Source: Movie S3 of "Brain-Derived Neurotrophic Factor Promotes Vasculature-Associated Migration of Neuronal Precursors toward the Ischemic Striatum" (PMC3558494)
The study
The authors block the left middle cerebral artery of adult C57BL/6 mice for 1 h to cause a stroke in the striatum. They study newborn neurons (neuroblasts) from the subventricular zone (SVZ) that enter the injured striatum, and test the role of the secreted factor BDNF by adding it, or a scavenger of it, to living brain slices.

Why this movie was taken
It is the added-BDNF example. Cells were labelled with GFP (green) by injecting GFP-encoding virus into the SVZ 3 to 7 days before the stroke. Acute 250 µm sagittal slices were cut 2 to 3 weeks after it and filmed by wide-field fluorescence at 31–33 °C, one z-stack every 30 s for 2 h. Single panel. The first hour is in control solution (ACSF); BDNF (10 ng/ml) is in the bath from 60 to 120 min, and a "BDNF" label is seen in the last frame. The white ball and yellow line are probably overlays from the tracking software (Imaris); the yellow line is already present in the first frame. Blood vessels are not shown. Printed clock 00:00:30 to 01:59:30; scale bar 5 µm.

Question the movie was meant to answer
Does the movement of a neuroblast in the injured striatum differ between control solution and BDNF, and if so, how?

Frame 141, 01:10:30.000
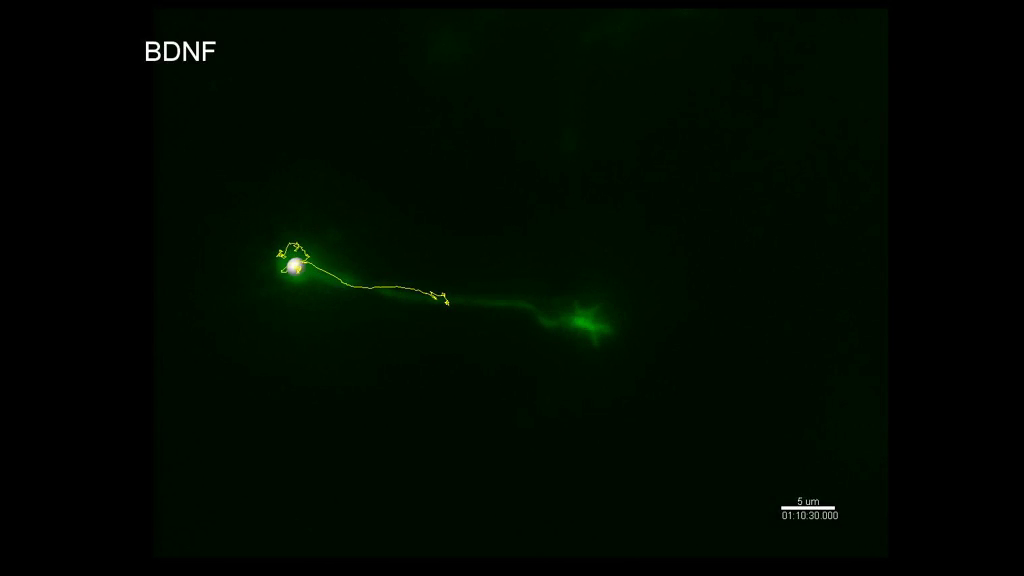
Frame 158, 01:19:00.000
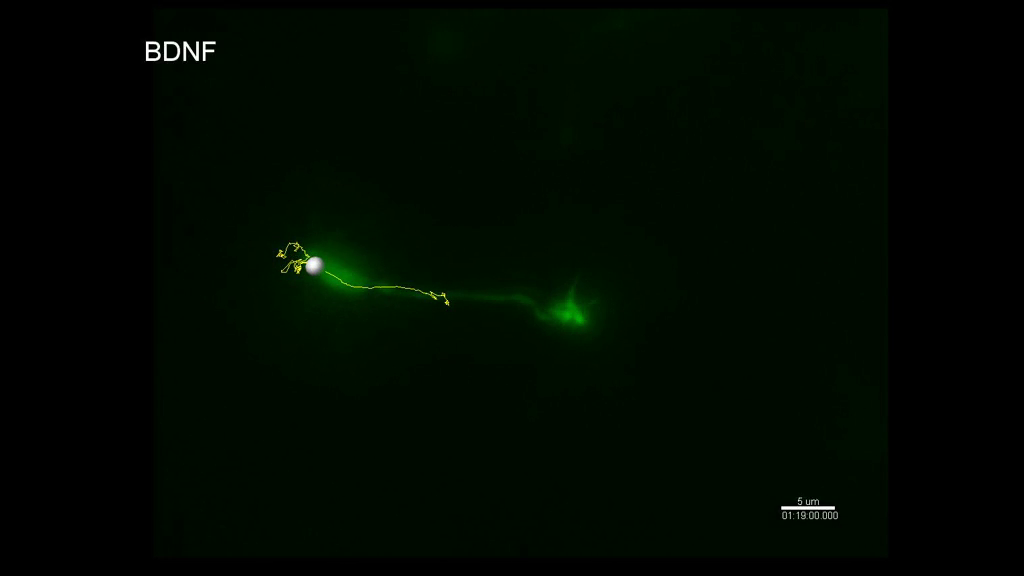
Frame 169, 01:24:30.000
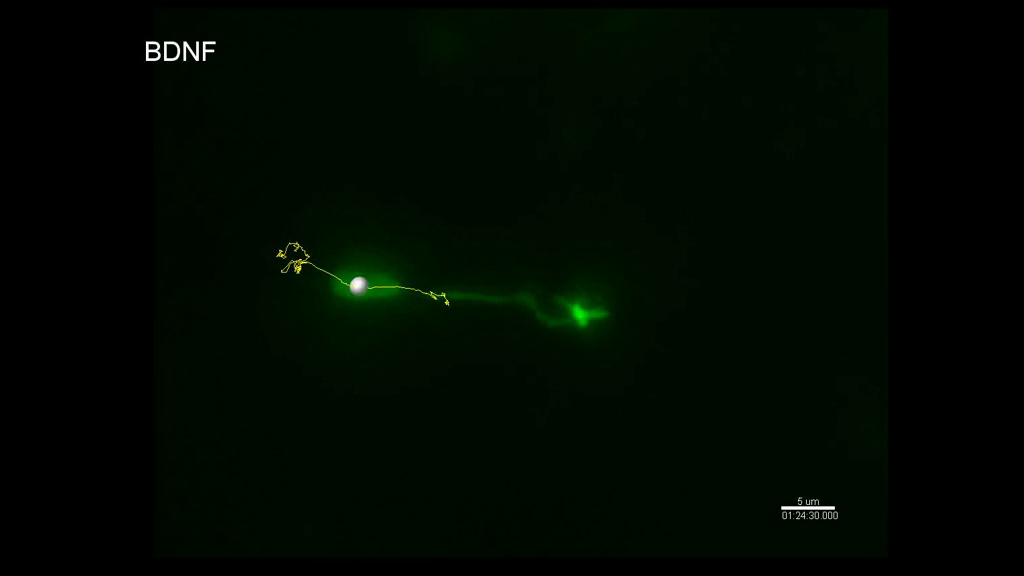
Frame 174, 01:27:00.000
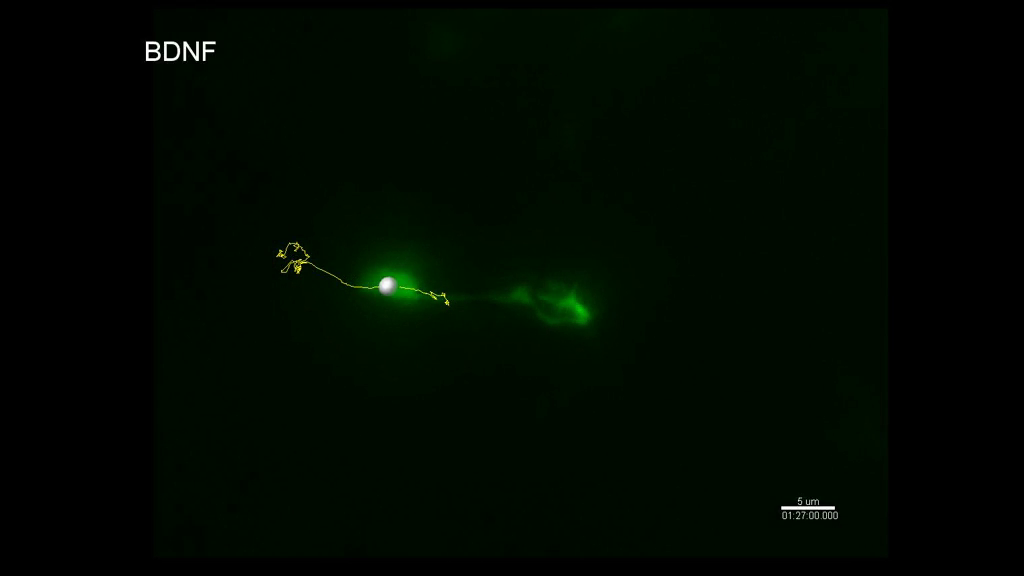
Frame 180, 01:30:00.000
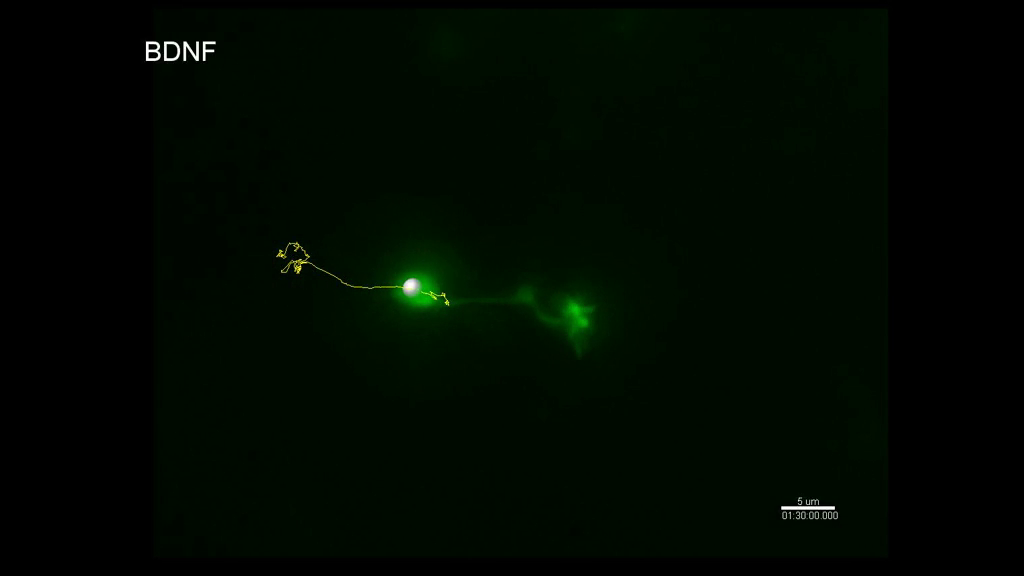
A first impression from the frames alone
The front falls back as the soma begins to advance, as if one contraction pulls both ends together. At the exit from pause the growth-cone core retreats by 1 to 2 µm while the base of the process fills and the soma starts forward; the core then recovers about 1 µm. Opposite movement at the two ends cannot be rigid drift. By inference, contraction or tension in the leading process starts the jump, with the soma's grip yielding more than the front's. A purely rear-driven push would not predict front retreat. This could be a mechanical signature separating real jumps from the failed tapers of the first hour.

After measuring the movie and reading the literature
Cell tip slips back; pulling is not shown
In one newborn neuron the leading tip slipped back by about 1 micrometre as the cell body began a jump, but five of its seven quick slips came without a jump, and in the one other cell that could be scored neither of two jumps had a slip.

What could not be tested comes first: nothing here measures tension, contraction or adhesion, so the proposed cause is untested. What can be tested is whether the growth cone moves back, whether that is special to jumps, and whether the connecting process moves with it.

The retreat is real but modest. In one cell, at one jump, four core measures move back 0.7-0.85 µm in frames 153-161 and then recover; background drift is at most 0.07 µm. It begins before the cell body's step at about frames 157-159, while the base of the process fills. The cone shifts nearly as a whole, 0.75 µm back and 0.57 µm sideways, so I no longer call it mere exchange of fan arms.

It is not special to jumps. Two of seven rapid retreats accompany body advance above 1 µm; five do not, including one of 0.90 µm. Only one of four detected advance onsets has a retreat, and the core shows no mean retreat while the body advances. Against my reading, those two retreats are the largest of the seven, and two of three earlier fills of the process base had small retreats of 0.3-0.4 µm. The latter also means that retreat does not separate real jumps from failed ones.

The pull is not visible in the process. Its S-bend behind the cone moved 0.1 µm forward rather than back, while an injected 0.8 µm shift was recovered as 0.67 µm. During the second retreat a bulge travelled forward, though bend tracking is unreliable by then. Bend and cone covaried slowly over frames 1-165 (r 0.45) but not over 120-165. A smooth tube sliding along its bend would escape this test.

In Movie S1 none of two jumps by one cell shows a front retreat, at the one usable threshold. Movie S2 is too blurred.

The source paper describes growth cones that constantly extend and retract, with the body moving after stabilization; its plots follow the body only, and Fig 7B is too coarse in time. The nearest work I opened reports repeated expansion and retraction of growth cones in injured cortex, with collapse followed by slowing. Pulling by leading-process tension is also established, and the reported trigger in olfactory interneurons is extension.

Conclusion (inference): routine local growth-cone movement, about 75% likely for this cell. The timing of one retreat with one jump is all that is left, and no wider group is claimed.

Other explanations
1. One contraction pulls both ends (first reader). For: timing of 2 of 7 retreats, and the cone shifting as a body. Against: bend not moved back, bulge moves forward, 0 of 2 jumps in S1, no correlation at zero lag. Not excluded: a smooth tube sliding along its own bend, or tension between fixed ends. About 10%.
2. Local cone contraction ahead of the bend that triggers the jump. For: begins before the soma step; cone shifts as a body, partly towards the bend. Against: five retreats without a jump; 1 of 4 advance onsets. About 12%.
3. Drift, focus or splicing. At most 0.07 µm drift and no frame jump in 153-161, so not the first retreat. Drift of 0.22-0.25 µm in frames 162-178 may add to the second. About 3%.
4. Rear-driven push: untested. Front retreat does not exclude it, since cone retreats also occur without jumps.

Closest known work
All opened as passages only.
Nearest: PMC10924819: V-SVZ neurons in injured-cortex slices migrate with repeated expansion and retraction of growth cones; collapse is followed by soma slowing. Same behaviour; differs in lesion, and its collapse opposes retreat as a start signal.
PMC7490296: review; leading-process tension and proximal actomyosin contraction pull the soma. Same proposed mechanism; no front retreat at jump onset in the passages read.
PMC11790904: olfactory interneurons; process extension, not retreat, raises membrane tension and triggers rear actomyosin.
PMC4289176: leading-process actomyosin traction in cerebellar granule cells.
PMC4324876: seen in search only.
Left as new: only the timing of one 1 µm retreat with one jump in one cell, not shown to be specific.

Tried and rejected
Own claim narrowed: pure arm rearrangement within a fixed footprint is not established, because a whole-cone shift fits well. The x-only comparison sets without a target gave residuals 0.09-0.18 against 0.31 here. 
Kink x by row maximum ran to the window edge; discarded. Its correlation with the core (-0.76 to -0.91) is therefore not interpreted. Bend matching after about frame 170 is unreliable (match 0.74), so it does not test the second retreat. Fluorescence rear edge missed the visible jump; discarded. First S1 tracker jumped between objects; replaced in a check. Velocity correlation: -0.04 to -0.15 at zero lag, inside or at the edge of the null; about -0.24 at lag -12 frames lies outside but is one of 11 lags. Automatic advance onsets include a return from a backward excursion, so 1 of 4 is a rough count. Checks ended in errors (a check gave border positions only).

